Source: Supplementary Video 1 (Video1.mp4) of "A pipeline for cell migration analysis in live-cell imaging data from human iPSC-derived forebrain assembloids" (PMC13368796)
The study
The authors fuse ventral and dorsal cortical organoids grown from human iPSCs, film fluorescent cells in the living assembloids at day 110-120 by spinning disk confocal microscopy, and build a workflow for image clean-up, manual 3D tracking and motion analysis.

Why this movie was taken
It is a visual check of the manual tracking. Only the ventral organoid received virus before fusion; the grey signal is EYFP under the broad EF1α promoter (the supplement calls it the EGFP channel), filling whole cells. Top: projection through Z of a region containing the boundary, ventral part bottom left, dorsal part top right; open yellow circles mark the current positions of eight tracked cells, yellow dots their previous positions. Scale bar 200 µm. Bottom: eight small projections, one per tracked cell, each re-centred on that cell at every time point; the length of their scale bar is not known here. Volumes were taken every 30 min (Z-step 20 µm); clock in h:min, 00:00 to 16:30. Movie frames repeat.

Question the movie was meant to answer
Do the manually marked positions match the labelled cells over time, and how does each cell behave?

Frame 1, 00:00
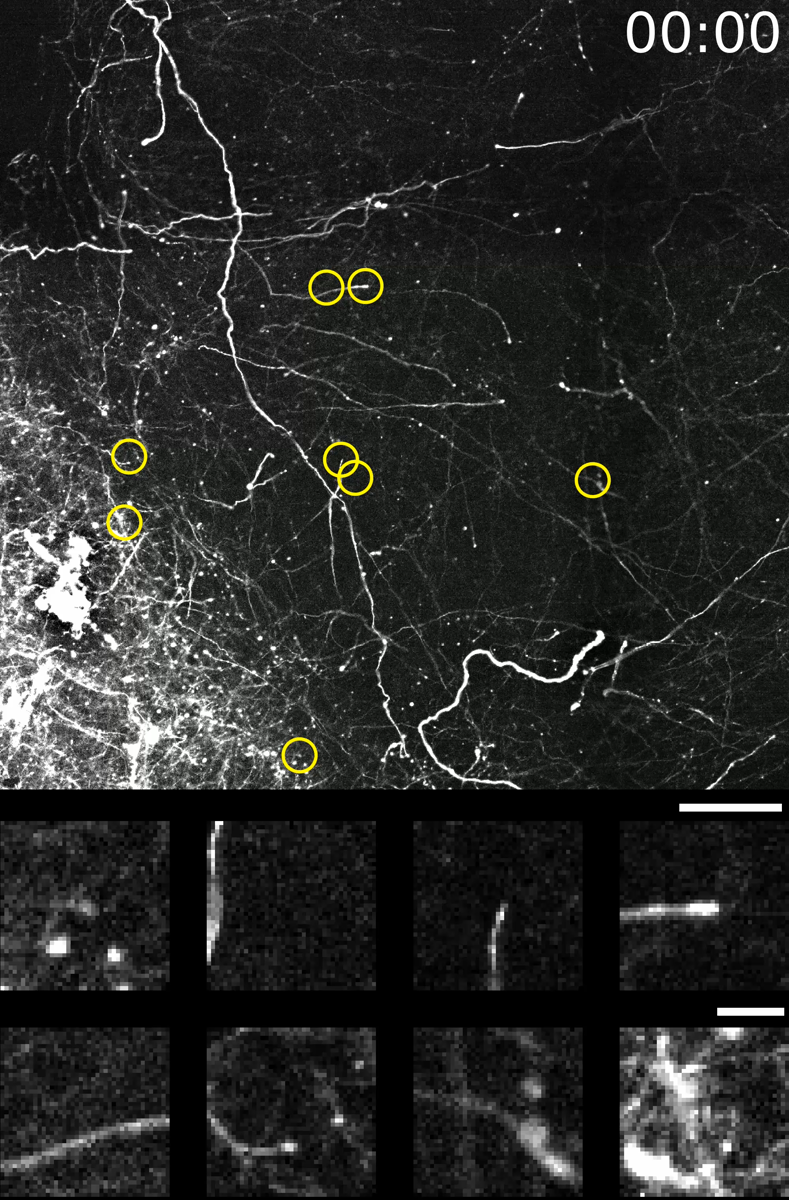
This assembloid models the route by which cortical interneurons reach the cortex: born in the ventral forebrain, they migrate tangentially into dorsal tissue. In other preparations such a cell extends and branches a leading process to sample guidance cues, then pulls its nucleus forward in jumps, using microtubules ahead of it and actomyosin contraction behind, so pauses alternate with fast steps. Following eight cells every 30 min asks whether these behave that way.

Because only the ventral organoid received virus before fusion, labelled processes on the dorsal side most likely come from ventral cells. EF1α is broadly active, however, so EYFP does not identify interneurons; axons of ventral neurons and glia can be labelled too.

The ventral tissue is a dense mesh of labelled cells and neurites around a very bright clump, while long, sparse processes already span the darker dorsal territory, so outgrowth was well under way before filming. The tracked cells range from the ventral edge to well into the sparse region, two of them next to a long, thick process. Some close-ups show a thin process with a bright tip, but several lack a clear soma, and the one in dense tissue is hard to separate from its neighbours. No past positions are marked, so movement cannot yet be judged.

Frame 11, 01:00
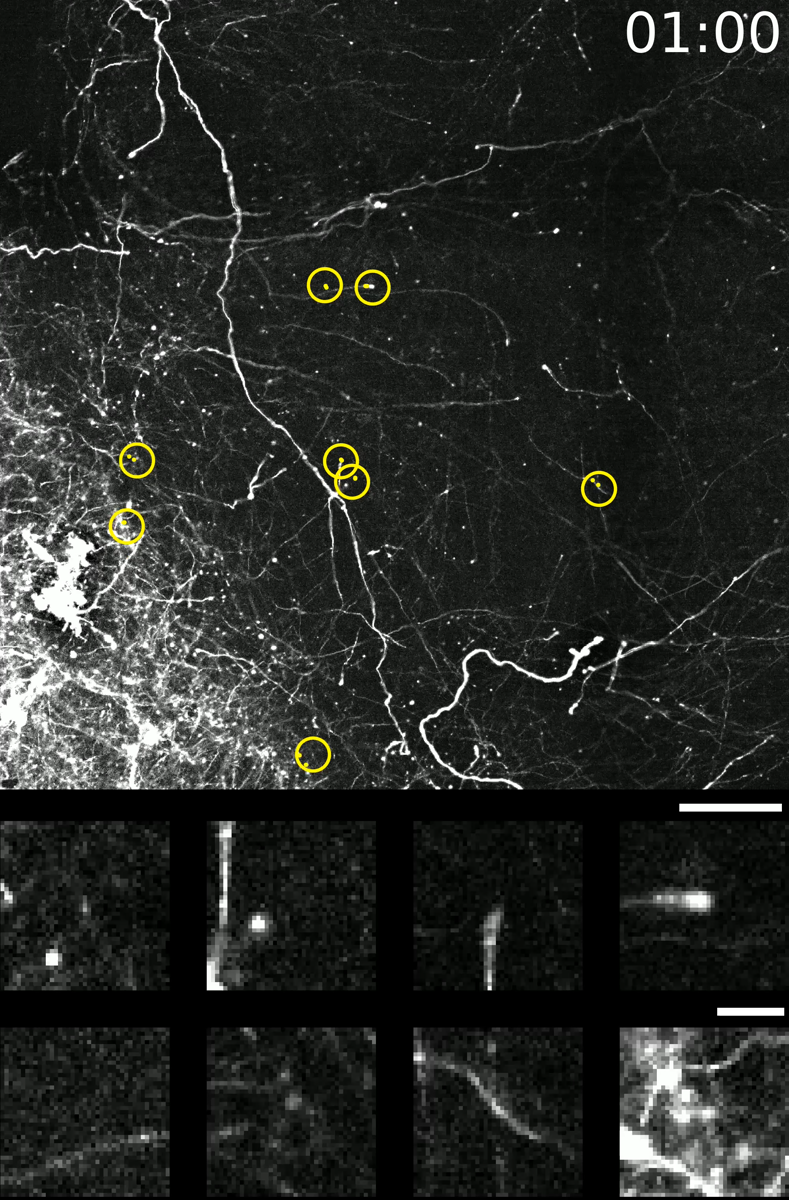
Process tips are more active than most tracked bodies. Several free ends in dorsal tissue extended about 30–50 µm in this hour while the long, thick process beside them stayed in place, so this is real growth rather than drift. Two untracked neurites converged: one turned steeply as it reached the other's shaft just behind its tip, as a growth cone can on contact, although the two may lie at different depths. The thickest process also began a short side branch behind its blunt end. Such extension and branching would fit growth cones or leading processes probing the tissue, probably through actin at the tip with microtubules following; a soma has not been shown to follow.

Among the tracked objects, the farthest dorsal one moved about 20 µm away from ventral tissue, and one at the ventral edge a similar distance toward dorsal. A bright-tipped one advanced about 15 µm, mostly in the second half hour, and its bright region became shorter and thicker, possibly a body catching up with its process. Others barely moved.

The lowest marker zigzags among look-alike spots. One beside the thick process sits on empty background while a bright spot moves out between it and that process's branch point, so both tracks are uncertain.

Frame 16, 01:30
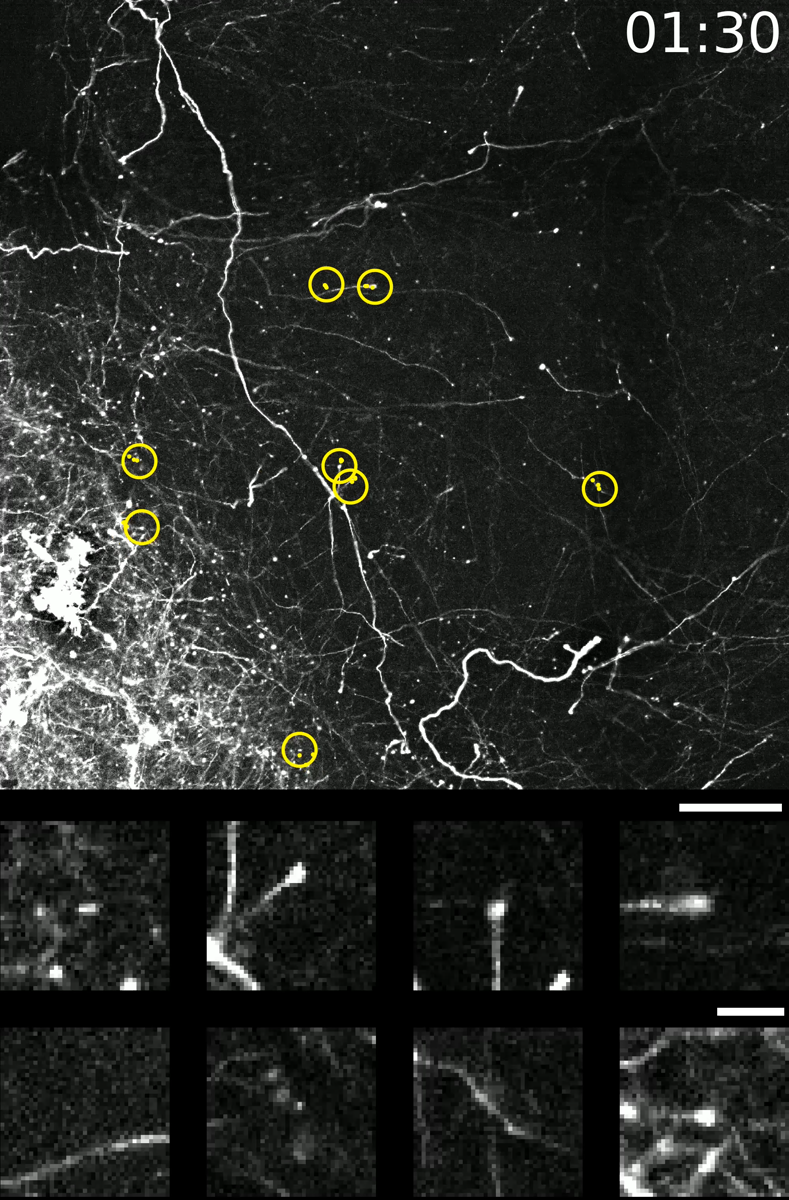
At least two of the tracked "cells" now look more like process tips than migrating bodies. The bright spot beside the thick process shows a stalk running back to that process's branch point, so in projection it is a young side branch; its bulb moved roughly 10–15 µm outward, though its marker sits slightly off it. Its neighbour's tapered end, on a stalk from the same branch point, rounded into a bulb and pulled back slightly. A stalling growth cone could round up like this as its actin edge collapses; a small soma trailing a process is less likely but not excluded.

The farthest dorsal object barely moved after its earlier 20 µm advance, and the bright-tipped one slowed to about 5 µm, with a dimmer tip that gives no further support to a body catching up. Such pauses fit saltatory migration, but growth cones pause too. Untracked ends kept extending, some by about 20 µm, and the neurite that had turned at its neighbour's shaft now projects beyond it, so it has crossed.

The marker nearest the bright ventral clump jumped nearly 30 µm dorsally, but its close-up scene changed completely, so a switch of target is possible. The lowest marker reversed again.

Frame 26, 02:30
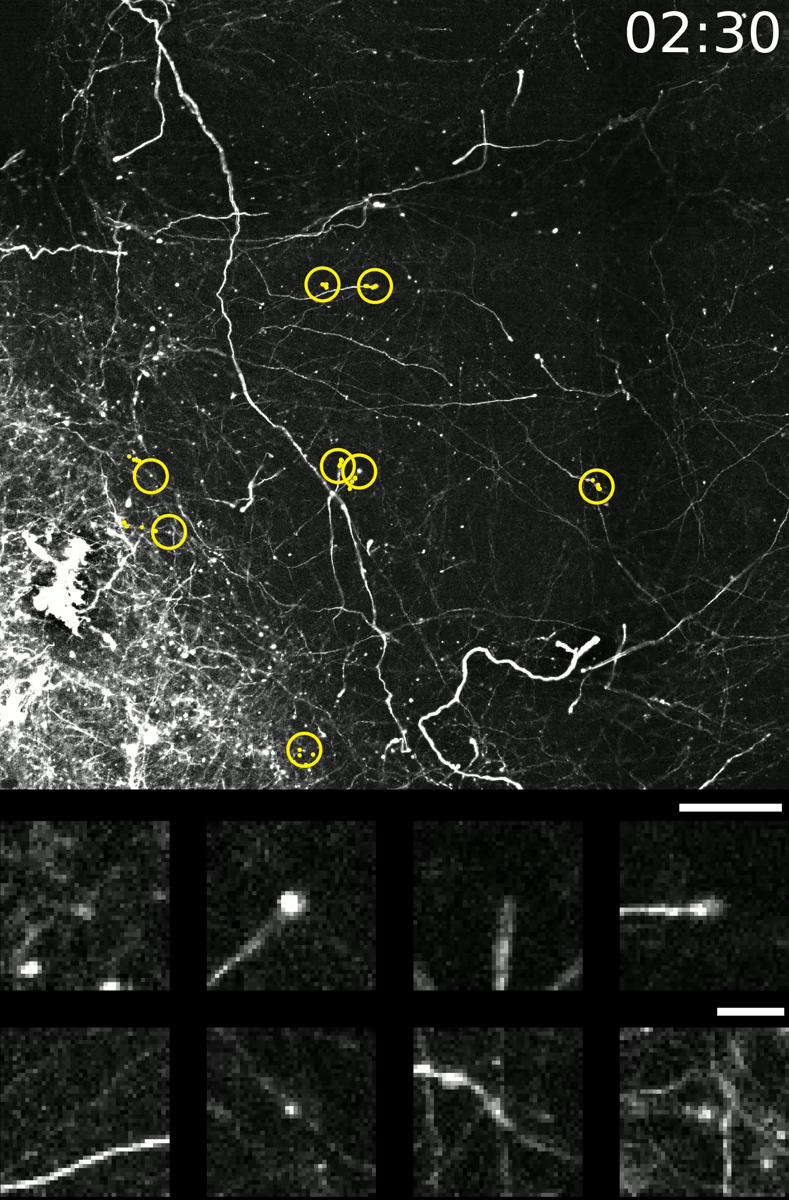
Fast movement now shows at the ventral edge. The object nearest the bright clump advanced toward dorsal tissue by about 25–30 µm in each half hour, following the similar step before. A compact spot lies near the centre while its surroundings slide past, as they should in a re-centred view, so real travel now looks likelier than the target switch I suggested. That pace would suit a migrating cell, though no soma with a leading process is resolved. Its neighbour jumped about 33 µm in the second half hour, but its appearance also changed, leaving that track doubtful.

The bulb beside the thick process moved about 20 µm farther out on its lengthening stalk; its marker lagged until 02:00, leaving the bulb outside the close-up, and then caught up. The apparent leap of nearly 40 µm is therefore a tracking correction. The adjacent tip lost its bulb without advancing, so rounding is reversible. The bright-tipped object paused.

The untracked neurite that crossed its neighbour kept growing beyond the crossing by about 40 µm on an almost straight line, while the neighbour's own free end extended a similar distance and bent away. Meeting another fibre therefore stopped neither. The short side branch of the thickest process lengthened, a true branch, probably driven by actin and then microtubule invasion.

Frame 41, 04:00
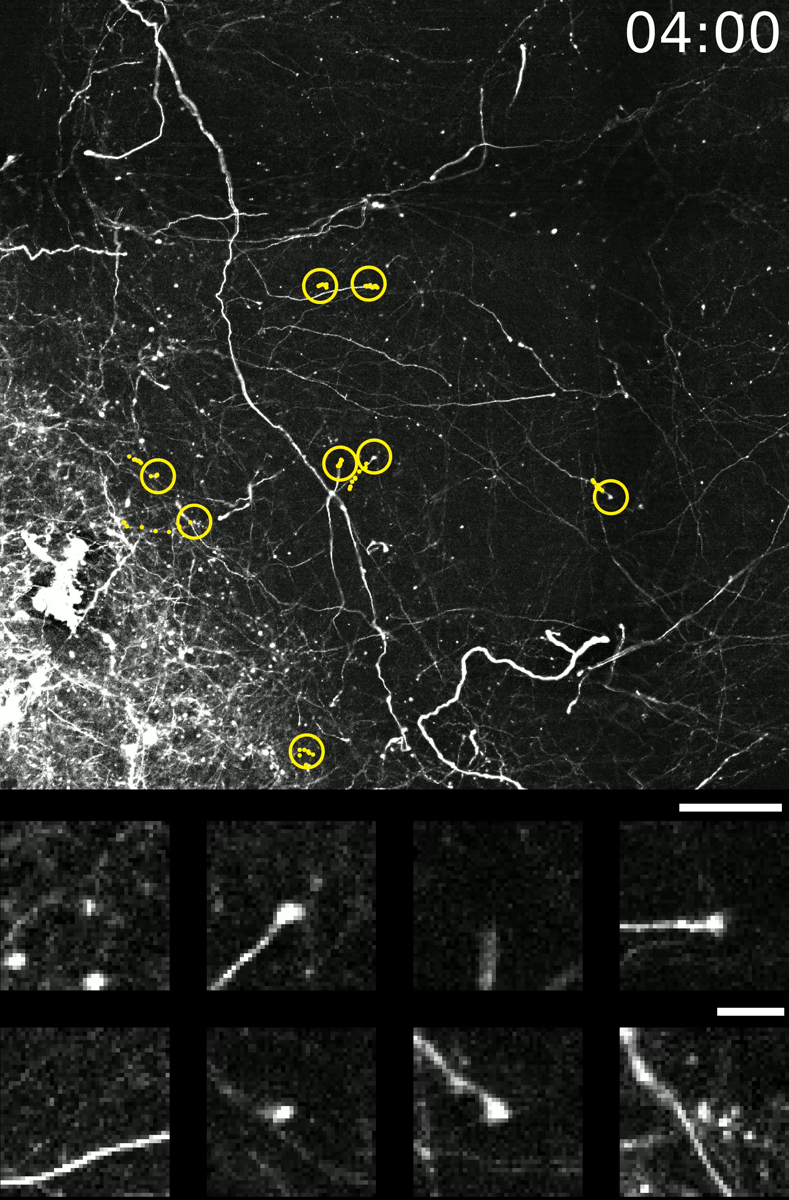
Growth at process tips still dominates, and its steadiness favours elongating neurites over nuclei advancing in jumps. The two dorsal neurites that crossed each other extended their free ends by roughly 45 and 55 µm, and the side branch of the thickest process grew by about 30 µm, so that branch was kept and probably gained microtubule support. Elsewhere, two untracked tips pointing at each other closed from about 57 to 19 µm apart, one advancing while the other waited. Other dorsal tips added 40–60 µm, but a short process near the ventral edge grew back toward ventral tissue, so not all growth heads dorsally.

Among the tracked objects, the farthest dorsal one slipped back slightly, then advanced over 20 µm in each of two half hours, brightening into a bulb with a faint stalk behind it. The bulb beside the thick process advanced about 40 µm, with a slow middle step. Both fit growth cones, though small somata with trailing processes remain possible. The bright-tipped object thinned, withdrew about 12 µm and re-formed its bulb.

The fast ventral-edge object slowed from about 25 to 10 µm per half hour among look-alike spots. The adjacent tip faded, leaving its marker ahead on empty background.

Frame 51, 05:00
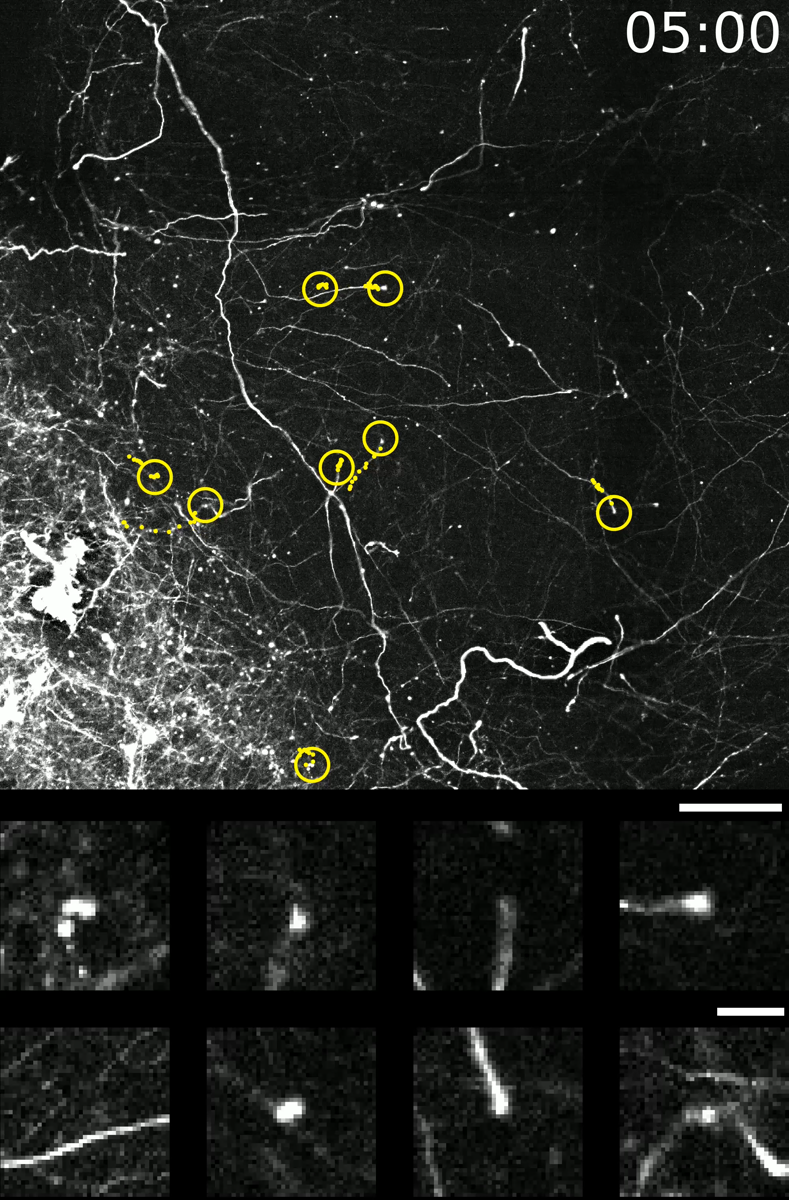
The growing ends in dorsal tissue are now steering as well as extending. The farthest dorsal object advanced about 10 µm and then nearly 20 µm while changing heading. Its stalk bent at 04:30, then lay along the new course as the bulb narrowed into a slender tip. A growth cone turning with its shaft following behind fits this best, probably through uneven adhesion and actin assembly at the tip; a leading process could turn the same way.

The bright-tipped object resumed at roughly 15 µm per half hour, so its earlier withdrawal was a temporary stall. The bulb beside the thick process moved nearly 40 µm, curving away from its earlier line while its stalk dimmed, perhaps by leaving the focal planes. Untracked tips added about 30–40 µm. The two opposing tips have met and now form one continuous line; they may have adhered end to end, or one may be following the other's shaft unseen.

The adjacent marker returned to its blunt process end, so its 10 µm backward step may be a marking correction rather than retraction. The fast ventral-edge object sped up again, but its surroundings changed completely in the second half hour, reviving the possibility of a target switch.

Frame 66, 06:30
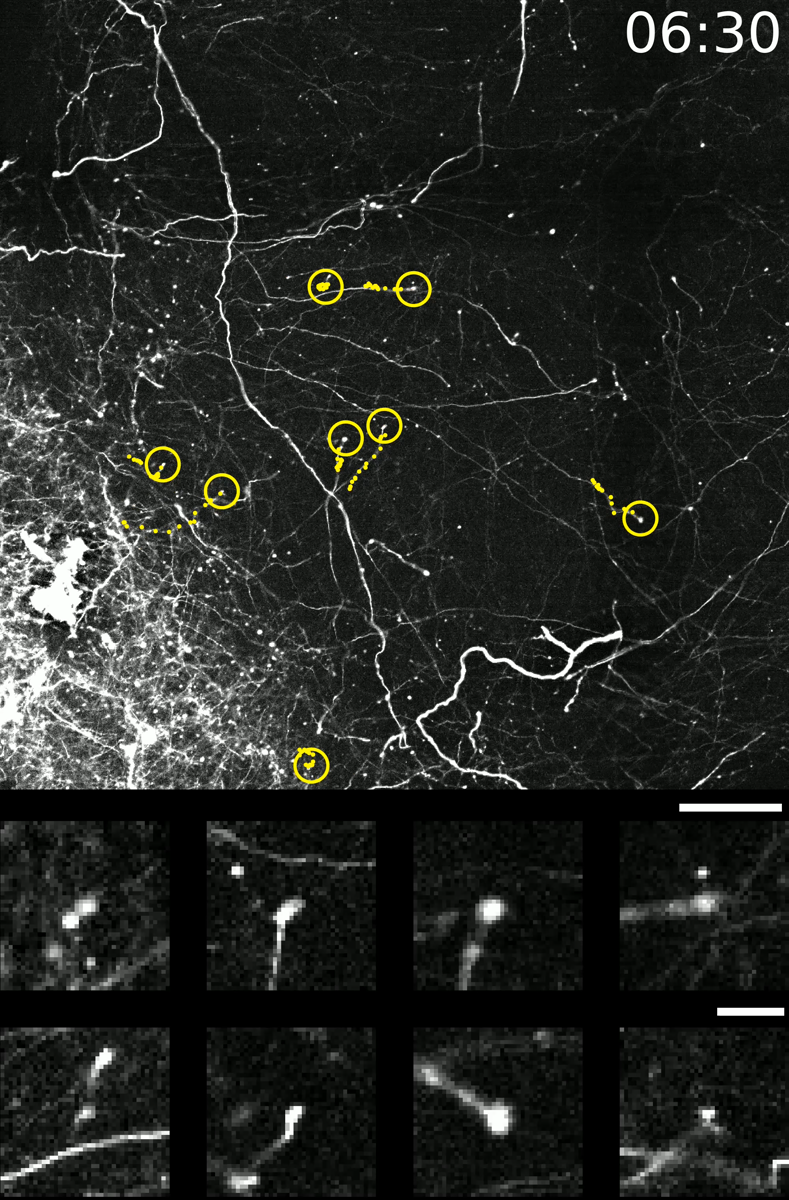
Advance now alternates between neighbouring tips, and a new one appears. At the tracked position that had hardly moved, beside the bright-tipped object's shaft, a bulb formed by 06:00 and by 06:30 had grown out about 20 µm on a thin stalk, ahead of its stationary marker. A new side branch could start like this, but no junction with the shaft is resolved; a tip rising from deeper planes is also possible.

The blunt end that had idled beside the thick process formed a bulb by 05:30 and then advanced about 15–25 µm per half hour, its stalk lengthening behind. Its faster neighbour slowed to about 10 µm until 06:00, then moved roughly 20 µm. Such stop-and-go fits growth cones gaining and losing grip locally, though leading processes can behave alike. Because this bulb accompanies advance, my earlier reading of rounding as a sign of stalling is too simple.

The farthest dorsal object turned again, its bent stalk straightening along the new course while it kept about 20 µm per half hour. The bright-tipped one sped up to nearly 25 µm even as its tip dimmed.

At the ventral edge, one tracked spot separated into two swellings joined by a thin thread, the leading one moving dorsally. This could be a swelling ahead of a soma, or a growth cone leaving a varicosity; no nucleus is resolved. The nearby fast object faded at 06:00, so its track remains doubtful.

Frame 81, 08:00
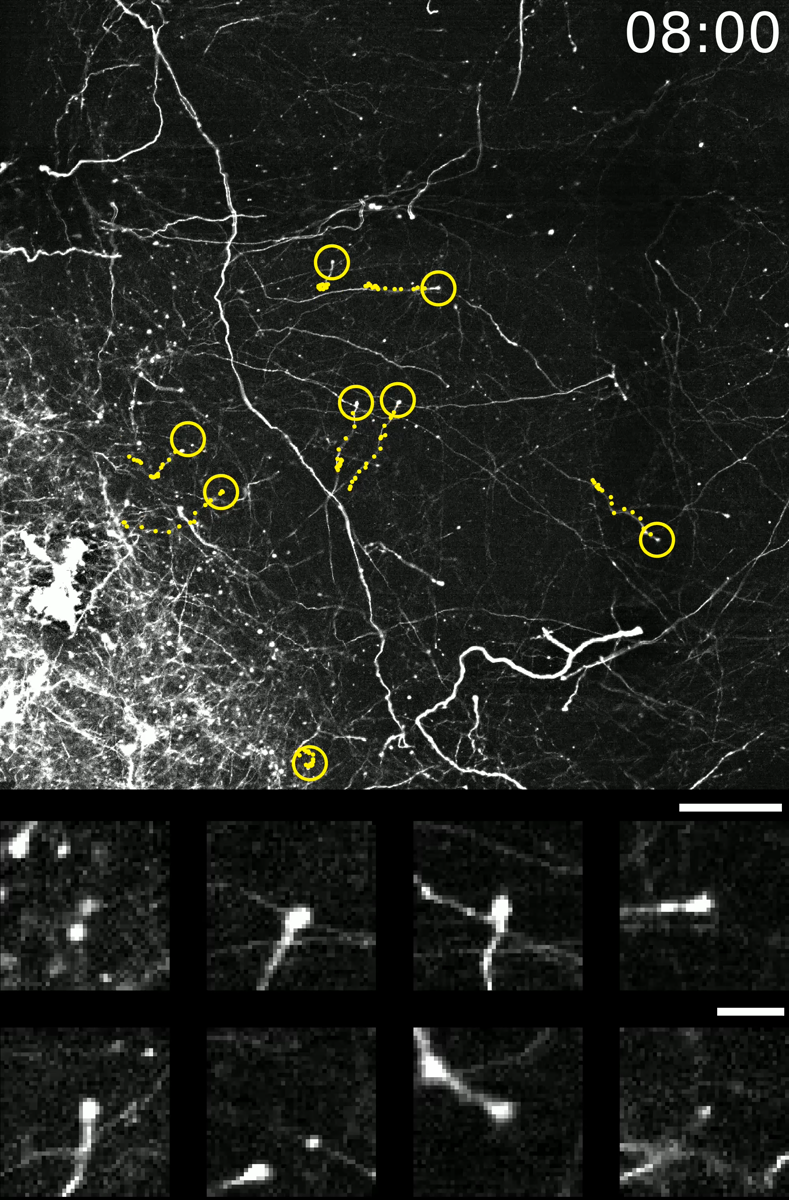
Several tips are now extending together. The two beside the thick process mostly advanced about 20–30 µm per half hour and passed a faint transverse neurite; one slowed to about 11 µm as it crossed and then recovered, the other kept its pace. Both kept bulbs on lengthening stalks, so in projection, at least, the fibre neither blocked nor captured them. This fits growth cones pulling on their own substrate, although they may have crossed at another depth.

The tip that had hardly moved appears to jump about 50 µm in the last half hour, but its close-up shows otherwise: its bulb had been growing ahead of a stationary marker since about 06:00, and only now did the marker catch up. Taken literally, that track would mimic a saltatory leap.

The farthest dorsal tip kept about 15–20 µm per half hour, then dimmed, with a brighter swelling on its stalk behind it. This could be a varicosity, a branch point or a small soma.

At the ventral edge, the split spot's marker stepped about 33 µm onto nearly empty background, between a weak spot ahead and a brighter, elongated one behind, so a target switch is possible. Its fast neighbour stopped.

